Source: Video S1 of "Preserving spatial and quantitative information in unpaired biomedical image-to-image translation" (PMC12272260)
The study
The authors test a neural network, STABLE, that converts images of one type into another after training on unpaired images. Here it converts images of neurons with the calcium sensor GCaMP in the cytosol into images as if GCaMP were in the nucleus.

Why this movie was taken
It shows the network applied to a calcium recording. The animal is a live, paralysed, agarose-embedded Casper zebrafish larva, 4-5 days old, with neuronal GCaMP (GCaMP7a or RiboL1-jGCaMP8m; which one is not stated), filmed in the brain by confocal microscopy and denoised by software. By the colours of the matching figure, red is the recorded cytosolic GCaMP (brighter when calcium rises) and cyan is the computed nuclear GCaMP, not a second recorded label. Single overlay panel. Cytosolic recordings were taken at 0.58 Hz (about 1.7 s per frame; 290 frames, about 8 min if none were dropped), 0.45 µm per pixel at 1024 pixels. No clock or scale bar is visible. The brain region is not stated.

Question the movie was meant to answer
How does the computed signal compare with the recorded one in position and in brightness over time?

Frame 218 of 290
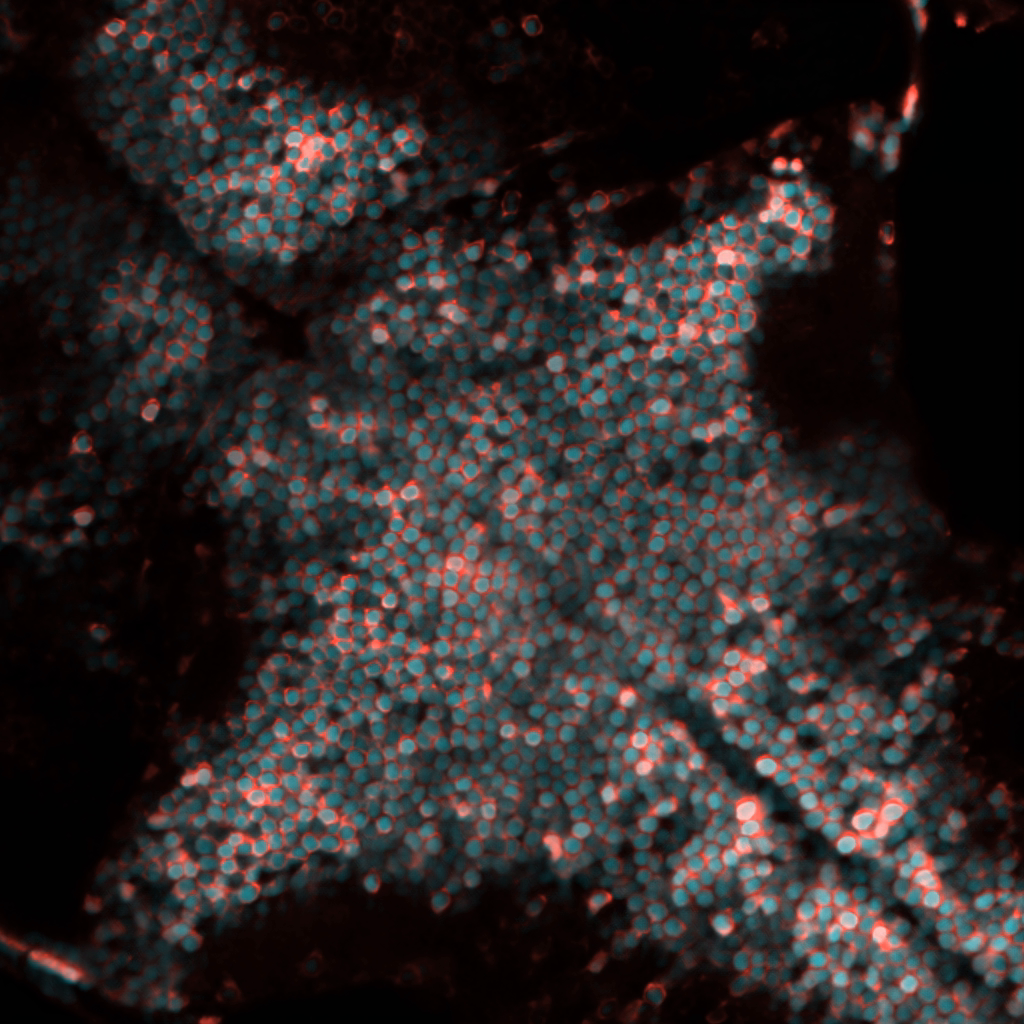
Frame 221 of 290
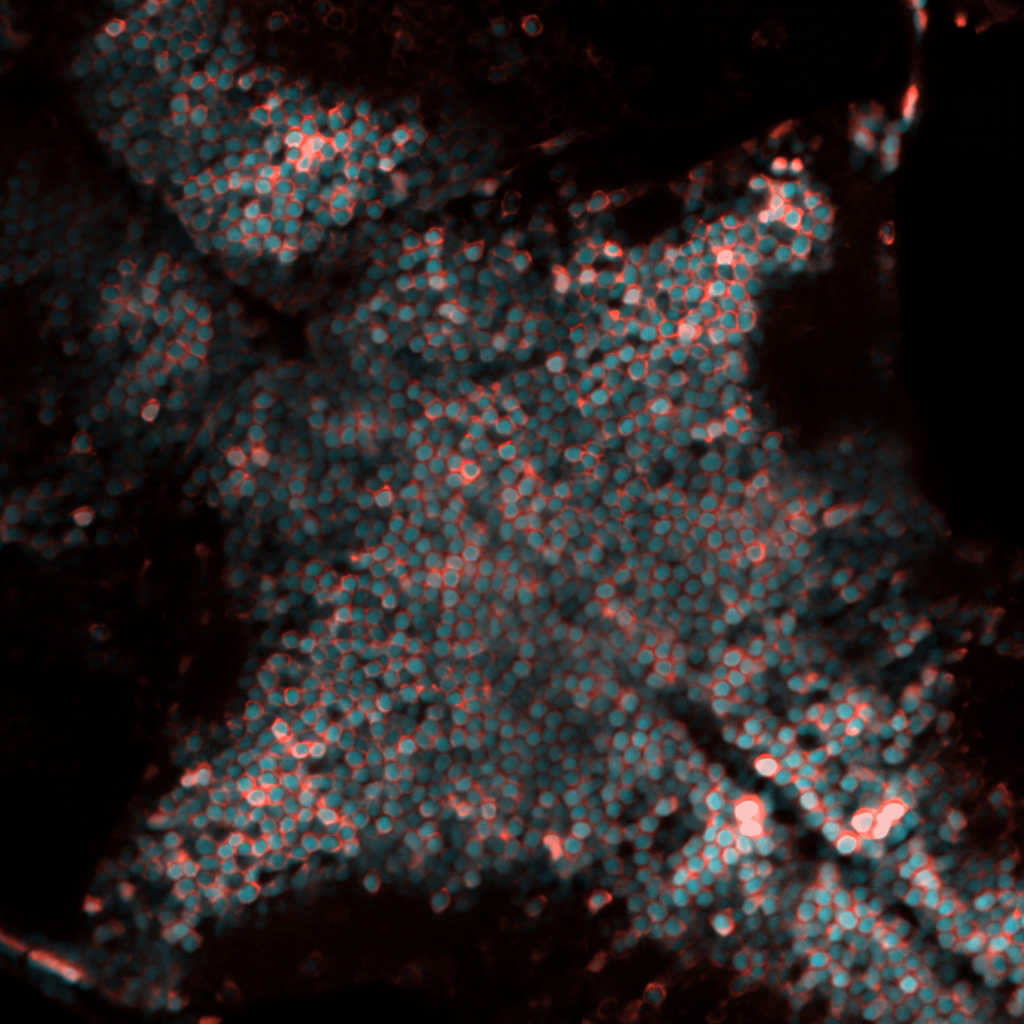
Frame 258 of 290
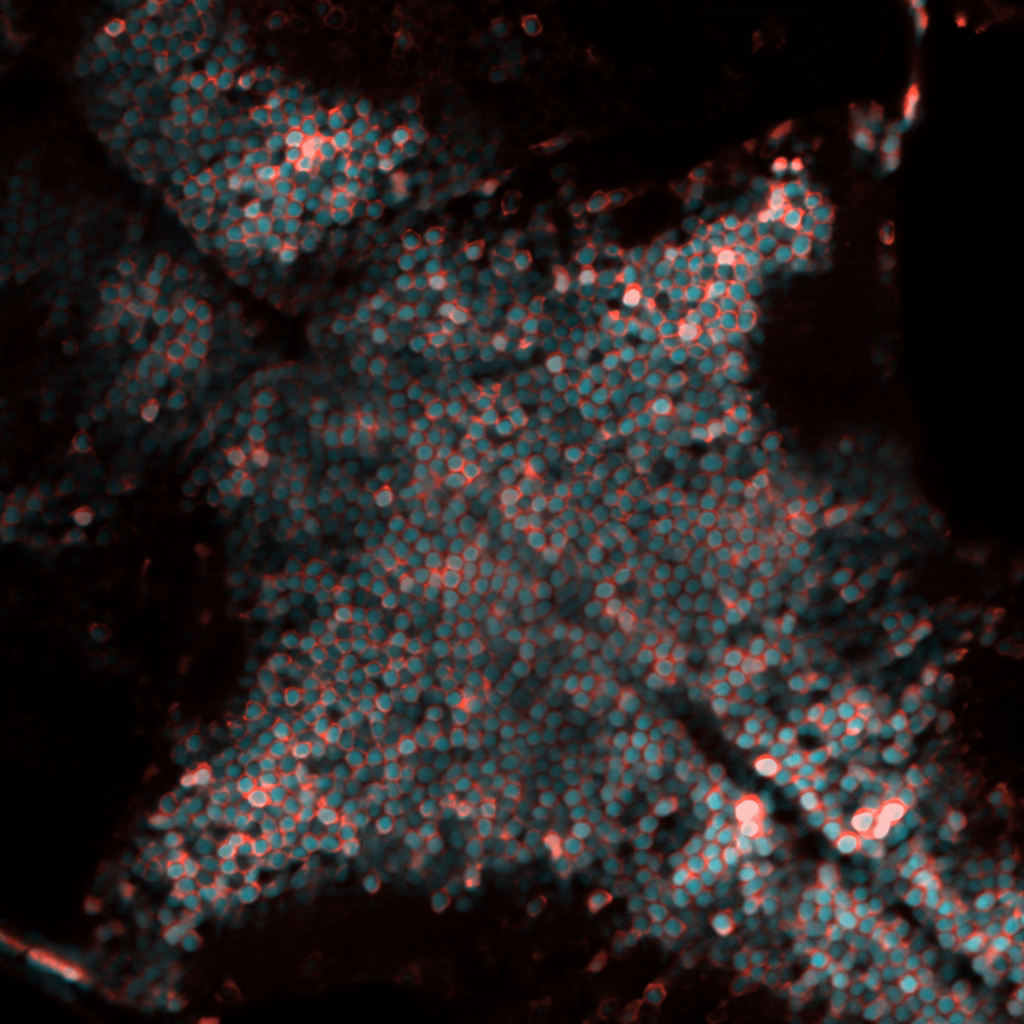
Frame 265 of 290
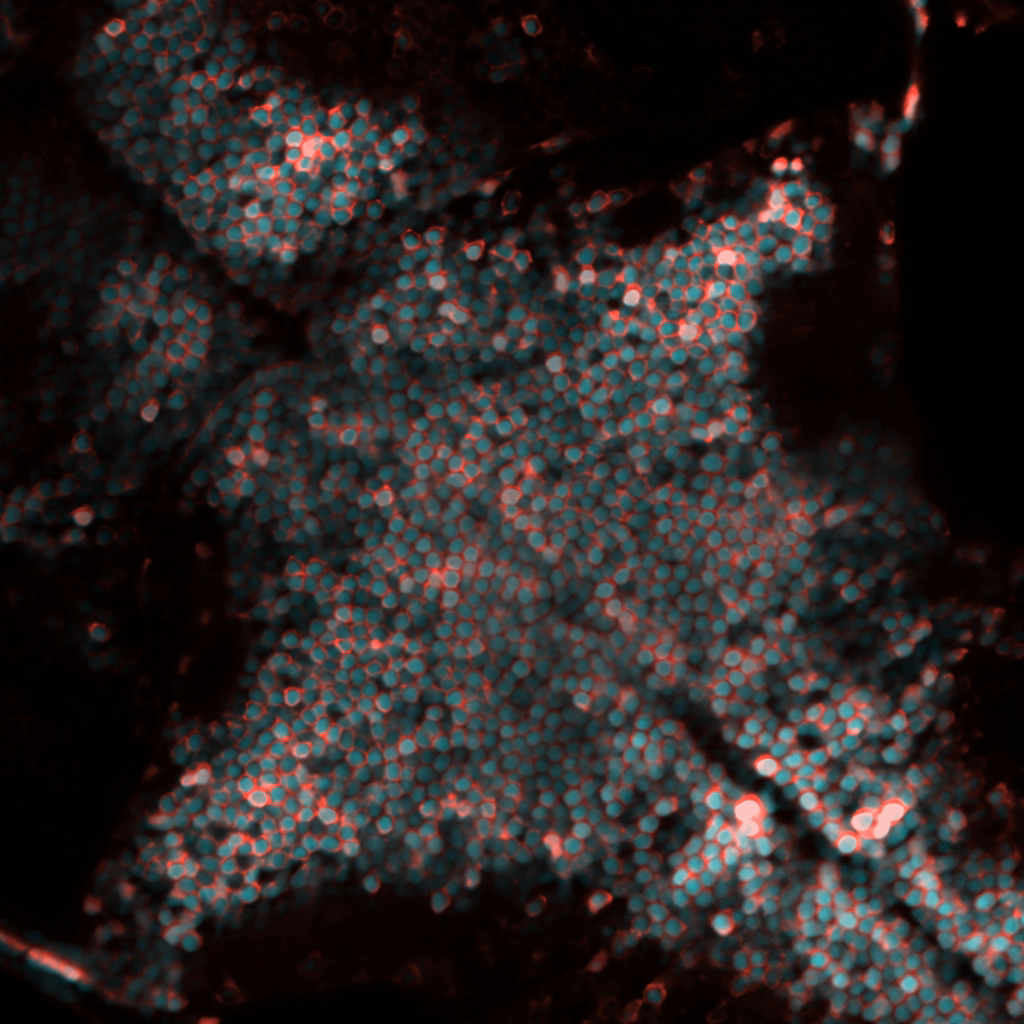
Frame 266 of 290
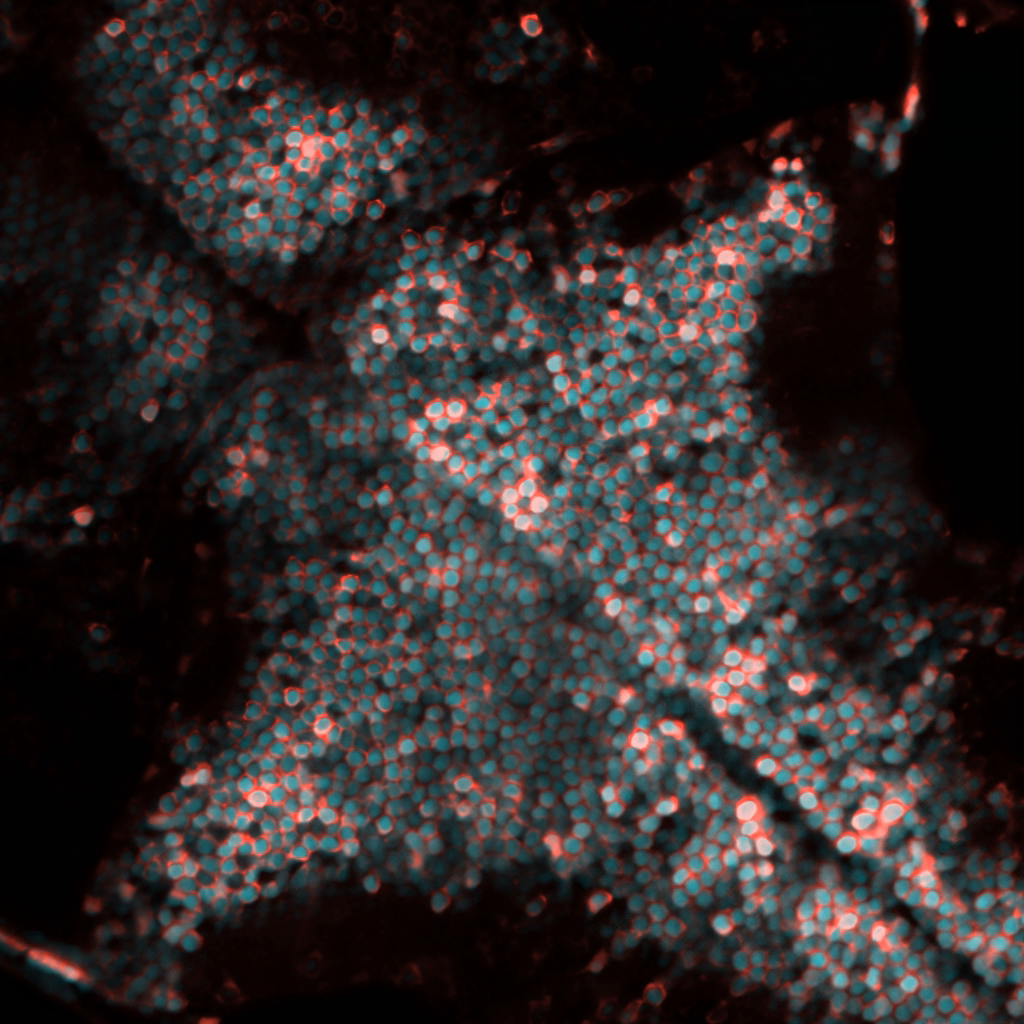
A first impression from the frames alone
Tonically bright cleft cells dim together when a burst strikes either half of the field. Seen: about 20 somata that stay bright through quiet minutes lose roughly 11 to 23% of their signal at frames 218, 266 and 287, and more weakly near 167. They recover within one to three samples. The dimming occurs whichever half bursts. It also occurs near frame 278, when only a local flash is visible, so its depth does not track the visible activity. Neighbouring cells brighten in the same frames and cells keep their lateral positions. Inference: these could be tonically active neurons that are briefly inhibited, or that pause during a motor-like command. The rival reading is a brief local depth shift from attempted movement. It is strengthened by the nearby diffuse midline strip turning into separate discs at 266 and merging again by 269. Display saturation may hide the true size of the fall.

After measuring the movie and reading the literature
Steady bright midline cells dim during brain bursts
In one larval zebrafish brain, 26 mostly bright cells beside the midline briefly lost some of their calcium-sensor light when neurons elsewhere in the field fired in a burst, and a small change of focus is not fully excluded as the cause.

Tests that would settle the cause (a calcium-independent label, a depth stack, raw data, a motor record) could not be run, and one substitute test of focus was partly unfavourable. What follows is therefore firm on the dimming and cautious on its cause.

The brain in this recording is mostly quiet, with a few sudden bursts, some led by one half of the field and some by the other. Of 1443 cells, 32 dimmed by more than 5% at all of frames 218, 266 and 287, where random quiet triplets give at most 10; 26 of them lie together beside the midline cleft, 8 on one side and 18 on the other. At bursts not used to choose them, 22, 17, 18 and 13 of the 26 dimmed (frames 278, 167, 48, 3), against 3.7 on average in quiet frames. The dip is 12 to 22% at the four late bursts and 6 to 10% at the three earlier ones. It is mostly over within one or two samples. Unsaturated cells dim as well.

The claim has limits. Five of 14 activity peaks, all small, have no dip, similar weak dips occur in quiet periods, and at 167 the dimming is almost one-sided.

The main rival is a slight change of focus. Against it, unchanged and brightening cells lie among the dimming ones, and unchanged neighbours keep their internal pattern and ring size; skin and 109 bright cells elsewhere do not dim. For it, the slow change over the recording resembles the burst pattern in two of three intervals (r=0.44 and 0.33; 0.13 in the third), and the same pattern appears with either sign in quiet frames. Falling activity or bleaching could do the same, so I put focus at about 20% and a real calcium fall at about 70%.

Inhibition, tonic firing, a motor command and a hindbrain location are inferences; none was measured.

The source paper uses this field to judge image translation. Figures 1, 2, S1, S2 and S5 and the searched text do not report or plot the dimming. The nearest paper I opened, PMC4841782, shows hindbrain cells on the opposite side decreasing after a fictive turn. What is left as new is a small two-sided group that dims at large bursts led by either half, in one fish: a new case of a known kind, worth checking in the deposited raw data.

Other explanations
1. Small depth shift from attempted movement or jitter: about 20%, raised after a check. For: drift and quiet-fluctuation patterns resemble the burst pattern in two of three intervals; cluster shares quiet fluctuations with unchanged neighbours (r=0.66); brief. Against: unchanged and brightening cells intermixed with preserved pattern and ring size; skin and 109 distant bright ROIs stable; pancuronium and agarose.
2. Denoiser (SUPPORT) undershoot near bright events: about 5%. Same cells at bursts in either half and at 278 when little else is active. Needs raw data.
3. Chance coincidence with spontaneous fluctuation: about 3%. Held-out bursts 3, 48 and 167 lie below every circular shift, although individually weak.
4. Display scaling, gain, laser dip or saturation: about 2%. Skin and distant bright cells do not fall; unsaturated cells do. Clipping hides the true depth in four of the five brightest.

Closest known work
Nearest: PMC4841782 (opened, passages): in paralysed larval zebrafish, contralateral ARTR and rhombomere-4 cells decrease after a fictive turn. Same: hindbrain calcium falls at a spontaneous motor event. Differs: side-specific and slow; here cells on both sides dim at bursts led by either half.
PMC6134141 (opened, passages): a small, mostly cerebellar cluster falls during visual motion. Differs: stimulus-locked.
PMC8260785 (opened, passages): cells that discharge tonically only during eye fixations. Differs: eye movements measured; saccade-related.
PMC8209155 (opened): no omnipause passage found.
PMC3674334, PMC13541626 (opened): no match in passages.
PMC4751628 (abstract): serotonergic cells active in dark, inhibited by light. PMC12702902 (abstract): human/primate omnipause cells beside the midline.
Left as new: only the two-sided midline group dimming at bursts of either half, in one fish.

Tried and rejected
Fixed coordinates missed the bright cells because of a header offset; replaced by segmented ROIs. Whole-frame dimming: rejected, mean rises at bursts. Duplicate frames: none. General rule that bright cells dim: rejected, 109 others do not. Reciprocal dimming of the quiet half: 1 ROI outside the box at all three upper-right bursts, 10 at both lower-left bursts; not claimed. 'Every burst': rejected for smaller activity peaks. Regressing out neighbours and far field leaves -6.7, -4.9, -4.1, -3.9, -4.1 MAD at 218, 266, 267, 278, 287 but only -2.9, -2.3, -2.5 at 3, 48, 167. Drift-template focus test: two of three intervals went against the calcium reading.

